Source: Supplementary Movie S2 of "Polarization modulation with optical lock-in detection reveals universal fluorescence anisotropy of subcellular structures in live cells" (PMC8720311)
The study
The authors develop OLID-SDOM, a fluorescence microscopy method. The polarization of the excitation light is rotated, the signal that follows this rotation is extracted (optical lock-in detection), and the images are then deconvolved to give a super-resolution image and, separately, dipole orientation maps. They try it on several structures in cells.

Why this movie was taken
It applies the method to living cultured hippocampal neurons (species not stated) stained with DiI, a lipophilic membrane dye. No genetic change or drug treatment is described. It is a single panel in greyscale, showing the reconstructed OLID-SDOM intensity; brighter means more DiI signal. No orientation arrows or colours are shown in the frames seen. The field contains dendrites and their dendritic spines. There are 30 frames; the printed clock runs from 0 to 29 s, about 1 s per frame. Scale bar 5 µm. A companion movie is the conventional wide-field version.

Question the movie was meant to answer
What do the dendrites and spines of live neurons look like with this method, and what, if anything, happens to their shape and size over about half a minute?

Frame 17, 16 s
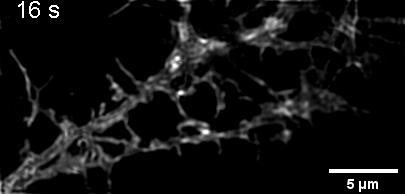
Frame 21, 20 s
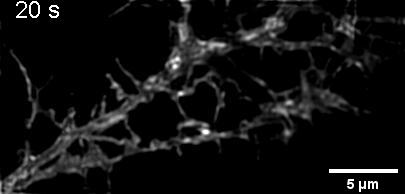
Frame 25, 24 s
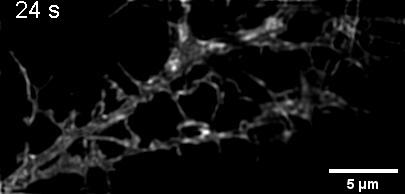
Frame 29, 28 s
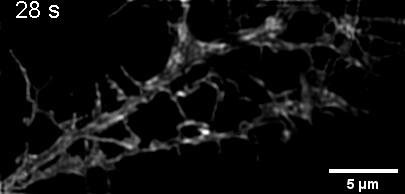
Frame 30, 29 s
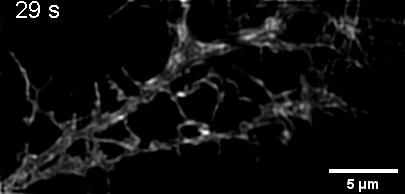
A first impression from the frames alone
A spike seems to change roots: the tip survives while its original base detaches and leaves a bright remnant on the shaft. Seen: after the older stub joins the newer protrusion, a bright spot develops at the newer limb's base (22-24 s) and becomes a short foot lying along the shaft (25-26 s). It is separated from the spike at 27 s and gone at 28 s. The tip keeps rising, now over the older stub's root. Inference: the distal part of one filopodium may be handed to another's base by zipping, with the abandoned root collapsing into the shaft. That would be lateral fusion or exchange between protrusions of one cell. Adhesion or overlap without membrane fusion, or a root leaving focus, could look the same.

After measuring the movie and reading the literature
Two neighbouring dendrite spikes merge into one
In one event on a living dendrite, two thin neighbouring spikes touch and draw together into one stalk within about eight seconds, leaving a bright foot where one was rooted, but the images cannot show that its root was truly cut off.

What cannot be tested comes first: one pair, one plane, a dye that marks all membranes, and a movie that ends two seconds after the key moment. Whether membranes fuse, whether both spikes belong to one cell, and whether a root is cut are all beyond these data.

Two thin protrusions stand side by side on the thick dendrite, about 0.6 µm apart. The left stub is older. The right limb appears at 15 s and lengthens steadily, about 1.7 µm over the next 14 s. At 21 s a bridge from the stub reaches the right limb high above the shaft, making a small arch.

From 23 s a bright foot develops where the right limb meets the shaft. The arch then persists for several seconds, and at 26-27 s its lower gap fills at all measured heights almost together. That is not the downward progress of a plain zipper, although one frame per second could hide a fast one. The junction brightens and the limb moves left. At 27 s the foot is an isolated spot in the OLID reconstruction. The link between spike and foot halves, a drop seen in only the lowest 1-2% of ridge pixels elsewhere, and becomes about equal to the link to the left root. By 29 s no separate right leg is resolved. So the first reader's description is largely right.

Two findings speak against its conclusion. The foot is not gone at 28 s; it stays as a dimmer bump on the shaft. And the links to the two roots are about equal rather than reversed. In wide-field the shared base keeps 77-88% of its peak two-leg signal, though this cannot separate a kept root from a limb that brought its membrane along. The foot's brightening is also much weaker in wide-field.

The best explanation is lateral coalescence of two neighbouring protrusions into one broad-based stalk. Root exchange remains possible (about 0.2), as does overlap at different depths (about 0.15). No independent repeat was found.

The source paper does not describe this pair. Fig 6a shows it unmarked, separate at 20 s and joined at 25 s, and has no panel for the later separation. The nearest known result is zipper-like fusion of filopodial bundles within seconds in DiI-stained fibroblasts; contacts between dendritic filopodia are known in hippocampal cultures, on a scale of hours. This is one new case of a known kind. Only root transfer would be new, and it is not shown.

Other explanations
1. True root exchange (first reader): the right root severs and the left root carries the tip. Probability about 0.2. For: link halves at frame 28 (lowest 1-2% of the null), no separate right leg at frame 30, foot left on the shaft. Against: links about equal in frames 28-29, foot persists, only one second of clear isolation. The wide-field signal kept on the right is weak evidence against it, because the merged stalk, at x about 98, lies partly inside that window and a handed-over limb would bring its membrane along.
2. Overlap in projection, or the right root leaving focus. Probability about 0.15. For: single plane, DiI marks every membrane, base diffuse in wide-field at the end. Against: no loss of contrast, no drift, limbs move together after contact.
3. Reconstruction artefact. Probability about 0.05 for the whole event, higher for the foot's brightness and isolation, which are much stronger in OLID than in wide-field. Against: the merging is visible in wide-field.

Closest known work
Nearest: PMC7296148 (opened by keyword): in DiI-stained fibroblasts, filopodial actin bundles drift sideways, collide and fuse tip-first like a zipper over several seconds. Same: high first contact, timescale, dye, continued growth. Differs: bundles mostly in a lamellipodium, not free spikes on a dendrite; here lower-gap closure was not resolved as progressive. Left as new: the dendritic setting, in one event.
PMC3788765 (opened by keyword): dendritic filopodia of cultured hippocampal neurons contact each other; most contacts last at least 1 h, imaged every 30 min. Differs: far slower sampling; no merging or root loss in the passages read.
PMC5478281 (opened by keyword): axon shafts zipper, triangular loops collapse. Differs: axons, slower.
PMC9068697 (opened by keyword): growth-cone filopodia shift and kink near their bases. Differs: no merging in the passages read.
Other hits in searches 14-16, 20-22, 27-28 were seen only as openings; none described root exchange.

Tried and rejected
Plain progressive zipping as a shown mechanism: withdrawn, since the lower gap fills at all measured heights in the same one to two frames. At y=104-106 the gap ratio of 1.0 is partly forced by the search window and was not relied on after contact. Tip thresholds in a check caught a neighbouring spine; re-measured in a check. Drift, focus loss, repeated frames: not supported. Saturation of the foot: rejected, peak 179 of 255. OLID intensity as membrane amount: not trusted; wide-field used, though its right-half window includes the merged stalk. Independent repeat in MOESM4: none.

